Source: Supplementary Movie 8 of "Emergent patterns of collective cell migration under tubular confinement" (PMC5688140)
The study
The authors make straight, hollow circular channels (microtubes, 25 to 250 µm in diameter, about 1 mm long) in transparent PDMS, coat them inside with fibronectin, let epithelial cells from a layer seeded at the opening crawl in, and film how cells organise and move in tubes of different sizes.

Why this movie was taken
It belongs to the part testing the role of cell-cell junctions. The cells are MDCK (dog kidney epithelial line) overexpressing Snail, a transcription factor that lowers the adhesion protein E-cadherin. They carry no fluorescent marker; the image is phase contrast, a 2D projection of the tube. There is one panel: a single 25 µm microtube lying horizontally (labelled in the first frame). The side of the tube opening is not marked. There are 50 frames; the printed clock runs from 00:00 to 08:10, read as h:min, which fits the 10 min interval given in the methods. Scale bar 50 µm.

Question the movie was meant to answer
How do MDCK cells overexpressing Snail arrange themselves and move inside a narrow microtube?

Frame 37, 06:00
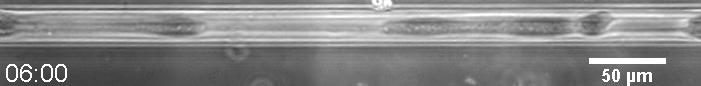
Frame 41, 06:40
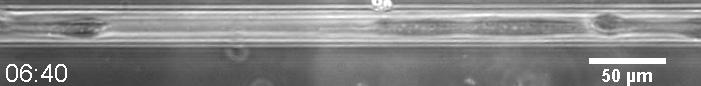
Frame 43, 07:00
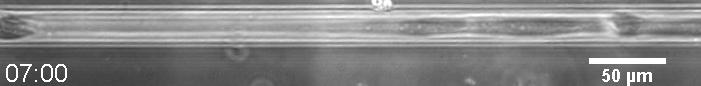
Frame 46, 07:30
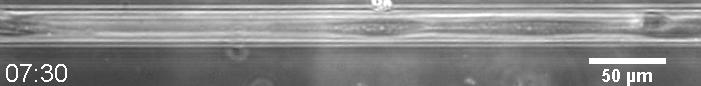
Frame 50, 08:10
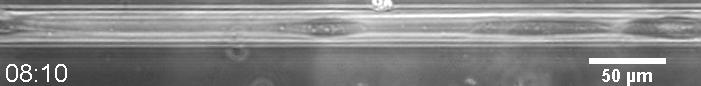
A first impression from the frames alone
The middle cell is drawn out in both directions with stationary granules, then snaps back at one end. Seen: between about 06:40 and 07:40 the middle cell lengthens at both ends (by my rough reading from about 75 to over 110 µm) while its granules barely move. Its ends follow the front daughter one way and the third cell the other, with no visible gap opening. By 08:00 the daughter-facing end draws in by about 30 µm, and a gap remains. Established: spindle cells normally crawl with one dominant front, and tension released from a stretched cell gives fast recoil. Inference: two neighbours leaving in opposite directions may have pulled on the middle cell through residual adhesion until one contact failed. Snail cells could then pass force in short episodes while still dispersing. The alternative is a cell with two active fronts spreading onto vacated wall. Frames 10 min apart and unlabelled outlines cannot separate these.

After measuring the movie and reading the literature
Middle cell spreads both ways, then withdraws
One dog kidney cell in a narrow tube lengthened in both directions as its two neighbours moved off and then drew one end in, at speeds that cells in the same movie also reach without being pulled, so a stretch-and-snap is not shown.

What cannot be tested comes first: nothing here measures force or contact, and 10 min sampling cannot show a recoil lasting seconds. This is one event, in one cell of the only Snail movie.

Near the end of the movie, the middle of three Snail-overexpressing MDCK cells in a 25 µm tube lies between a daughter cell moving left and a rounded cell moving right. The first reader saw it drawn out both ways, then snapping back, and suggested that the neighbours had pulled it.

The lengthening is seen. The cell goes from about 80 µm in frame 41 to about 120 µm in frame 46, right end first, with drift under half a pixel. Its brightest granule creeps about 15 µm to the right, so the body is slow, not fixed. No gap shows on the left until frame 47; on the right a bright band hides whether the cells touch. The left end then withdraws 27 µm, in steps of 11, 13 and 3 µm. 'Snap' overstates this.

The pulling explanation is not supported. Earlier, the same end pushed out about 10 µm into empty tube while the daughter approached, so it can extend without a pull, though this was slower and shorter than the episode. Two of two comparison withdrawals were at least as fast as the 'snap': cell 1's rear, with empty tube behind it, moved 16, 26 and 12 µm per frame, and the middle cell's own end moved 19 and 12 µm. Neither is a clean crawling rear: cell 1 was rounding up to divide, and a faint earlier contact is possible in the other. The right contact parted with little withdrawal. Two central granules kept their spacing and their drift did not quicken, which argues against uniform stretch but not against strain at the ends.

Three measurements favour pulling: the left end followed the daughter's rear closely, the daughter sped up afterwards, and the cell became longer than it had been before. Processes hidden beside neighbours in this projection are a third possibility.

My inference is a two-fronted spindle cell spreading onto vacated wall, then turning one front into a rear.

For Snail cells the paper reports single-cell migration, speeds and velocities, and invokes tug-of-war only for other MDCK tissue. Tension across contacts before separation is known in neural crest cells. A membrane label at 30 s intervals with a contact cut would decide.

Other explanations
1. Pulled by both neighbours through residual adhesion until one contact failed (first reader): about 17%.
For: one-to-one following on the left; the daughter's granule moved 9-15 px per frame in frames 43-48 and 18-21 in 48-50 (eye readings).
Against: points 1-5 above. Constant granule spacing argues only against uniform stretch; a stiff nuclear region could hide strain at the ends. At 10 min per frame, recoil of seconds to a minute can be neither seen nor excluded.

2. Uncovering or overlap: a process already lay beside the neighbour and was exposed as it left: about 12%.
For: it is a projection of a round tube; faint material lies between the two bodies in frames 26-33; cells overlap at right in frames 46-49.
Against: the boundary at x=466 in frame 43 looks sharp.

3. Drift, focus or display artefact: about 3%. Drift is under 0.5 px; the wall mark at x=487 stays fixed. Focus was not measured separately.

Contact inhibition of locomotion in the daughter could accompany any of these (inference).

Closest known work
Nearest, opened in passages: PMC5988567. Neural crest cells build tension across an N-cadherin contact before separating, shown by traction maps and laser ablation. Same kind of event as the pulling reading; differs in being colliding pairs with forces measured.

PMC4552721 (opened in passages): after loss of E-cadherin, repolarising cells break their junction by traction. Same principle, different cells.

PMC5688140 (source, opened in passages): tug-of-war, detachment and backward lamellipodia in MDCK tubes. Same device, cohesive tissue.

PMC5161303 (opened in passages): model of two-cell collisions on lines; no three-cell stretch in the passages read.

PMC5379206 (abstract only): HGF in MDCK; contractile forces pulling neighbours apart.
PMC6863396 (abstract only): membrane tension controls rear retraction.

Left as new: one unlabelled example in a Snail MDCK cell between two departing neighbours in a tube. A spindle cell extending at both ends and then retracting one is established general knowledge.

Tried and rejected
A texture map and a first granule kymograph were badly scaled and unused. Body width was dropped because it picks up tube-wall lines in empty tube. Automatic right-end thresholds fail where the third and fourth cells overlap, so that end was read by eye. A spot near x=487 was excluded as a wall mark. The middle cell's left end in frames 8-16 was tracked as a further comparison but gives threshold-dependent positions with no clean gap (lowest signal 7-10), so it was not counted. Searches on stick-slip, tug-of-war and fibronectin lanes gave nothing closer.

